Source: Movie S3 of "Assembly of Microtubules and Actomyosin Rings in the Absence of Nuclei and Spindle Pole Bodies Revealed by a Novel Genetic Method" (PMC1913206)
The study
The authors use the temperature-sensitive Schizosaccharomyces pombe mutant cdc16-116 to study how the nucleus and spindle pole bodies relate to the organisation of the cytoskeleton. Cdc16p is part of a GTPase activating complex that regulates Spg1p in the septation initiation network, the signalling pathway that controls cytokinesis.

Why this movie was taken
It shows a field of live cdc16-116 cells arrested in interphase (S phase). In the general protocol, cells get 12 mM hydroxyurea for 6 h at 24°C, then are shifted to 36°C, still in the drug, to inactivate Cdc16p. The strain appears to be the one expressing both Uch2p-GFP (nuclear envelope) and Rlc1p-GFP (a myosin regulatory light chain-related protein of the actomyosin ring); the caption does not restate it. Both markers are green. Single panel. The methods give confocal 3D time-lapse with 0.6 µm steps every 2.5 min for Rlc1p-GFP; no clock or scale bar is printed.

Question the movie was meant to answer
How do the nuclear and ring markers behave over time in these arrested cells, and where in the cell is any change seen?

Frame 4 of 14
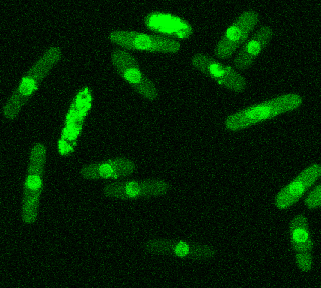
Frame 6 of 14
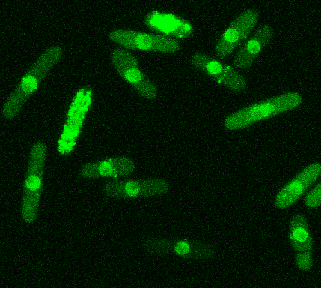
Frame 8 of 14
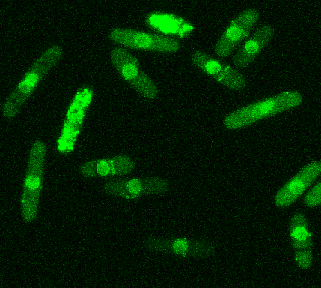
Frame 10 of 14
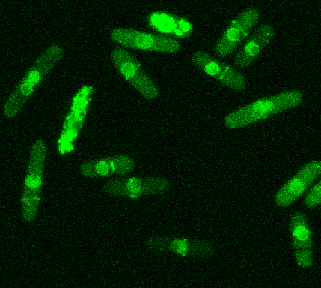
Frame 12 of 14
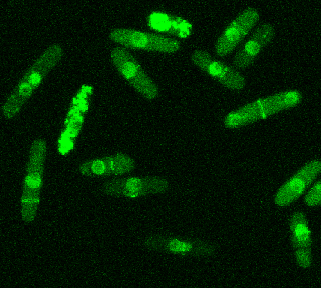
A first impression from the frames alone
Nuclear fate may be set by where the first Rlc1p clusters land relative to the nucleus. In the frames, nuclei whose Rlc1p clusters first gather to one side move clear of the ring. Those with clusters on both flanks at the nuclear mid-plane narrow there, ending as two close bodies or a body with a tail. My inference is a geometric bistability: a small initial offset lets cable or ring forces push the nucleus out, while a symmetric start balances them and traps it. Work cited in the notes shows escape versus cutting in mitotically arrested cells. An interphase version decided by the initial offset would be a further step. The sample is only about six cells.

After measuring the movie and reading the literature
Division rings pinch some nuclei, miss others
When seven fission yeast cells, most of them blocked before mitosis, built a division ring, the nucleus was split in two of them, drawn into a tail in one, and ended clear of the ring in three, while one moved away and came back, but the distance between nucleus and ring at the start did not reliably tell which would happen.

The test that the idea most needs came out weak. The reader proposed that where the first Rlc1p clusters land decides whether the nucleus escapes the ring or is trapped. Under one fixed detection rule, nuclei later split or tailed start 1.8-3.9 px from the first spot, and those that move or stay clear 4.1-19.5 px: a gap of 0.2 px, below error. Measured from frame 1 to the later ring plane, the first ring cell (2.7 px) equals a split cell (2.6 px). My earlier clean separation rested on hand-picked frames and groups chosen in hindsight.

The fates themselves are visible. Of seven cells with a readable ring and nucleus, two nuclei split: the upper long cell's becomes two lobes 14.5 px apart, pinched where clusters had sat on both flanks, and the dim cell's does so in the last frame. One, in the septated cell, is drawn into a tail without a resolved second body. Three end clear of the ring: two move as it shrinks, and one was always far away. The seventh, the first ring cell, left by about 10 px while its ring was full width, then came back as the ring closed. Two further cells are unreadable; one has clusters level with the nuclear centre but has not split by the end.

The cause is untested. A ring push fits two cells here and the single cells of Movies S1 and S2. But ring-free nuclei wander 4-5 px, a poorly segmented one 10 px, against 7.1 and 8.5 px for those two cells. Ordinary anaphase is unlikely in the split cells, because a truly mitotic cell in the same field sends its nuclei to the ends within two frames. A failed spindle cannot be excluded without tubulin and chromatin markers.

The source paper uses this movie to show off-centre rings and anucleate compartments; none of its four figures shows pinched nuclei or tests distance. The nearest paper, PMC7814194, already describes escape versus cutting in mitotically arrested cells, with movement starting before constriction and off-centre nuclei slipping further. What is left is a few examples in a mostly S-phase-arrested field.

My conclusion: both fates occur, probably by simple geometry at closure. Whether initial offset decides them cannot be told from seven cells.

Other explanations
1. Abortive mitosis in the split cells. For: arrest is leaky; 1 cell (M) in the field divides normally. Against: M's nuclei reach the cell ends two frames after f10, whereas F's lobes are 14.5 px apart after several frames and unequal (189 vs 144); the ring clusters come first. Ordinary anaphase unlikely; a failed spindle is not excluded. Figure 3 shows cytoplasmic microtubule bundles in nucleate compartments, but not in these cells. About 0.2.
2. Nuclear drift unrelated to the ring. For: A leaves early and returns; ring-free C and L range over 4-5 px, K 10 px with poor segmentation. Against: B and D step away as the ring shrinks. About 0.4 as a contributor.
3. Imaging overlap in a single green channel. Against, for F: gap stable f11-14. It could mislead for A, I and H (one frame).
4. Hindsight grouping. Likely explains the clean offset split in a check, given a check.

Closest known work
Nearest: PMC7814194 (iScience 2021), opened in parts. Same: two fates (30/57 cut7-22 cells displaced, 27/57 centred and destined for cut); movement begins as Rlc1-GFP assembles, before constriction; the Discussion says only nuclei already off-centre slip further away during constriction. Different: mitotic arrest rather than HU-treated cdc16-116; the passages read do not relate fate to ring-nucleus offset at first cluster detection. Left as new: examples of the two fates in a mostly S-phase-arrested field, and one nucleus (A) that left and returned.
PMC8015250 (abstract only): actin-cable-dependent interphase nuclear movement, an alternative cause. PMC4425460 (abstract only): Mid1 as nucleus-derived ring cue. PMC1913206: source paper, opened.

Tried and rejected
The hand-picked offset comparison (p) was replaced by a fixed rule at three thresholds plus a two-flank rule, which weakened the claim. Automated ring diameter failed because the nucleus dominates the profile; strips were read by eye. The unrestricted edge search was captured by the nucleus, so spots within 6 px of the nuclear centroid were excluded. Two-peak analysis was noisy for M and J. In S2 the nuclear mask included the ring in about f2-5, so early S2 positions are approximate. Searches on interphase cutting or displacement found mainly the mitotic-arrest paper; older cdc16 work may lie outside the open collection.

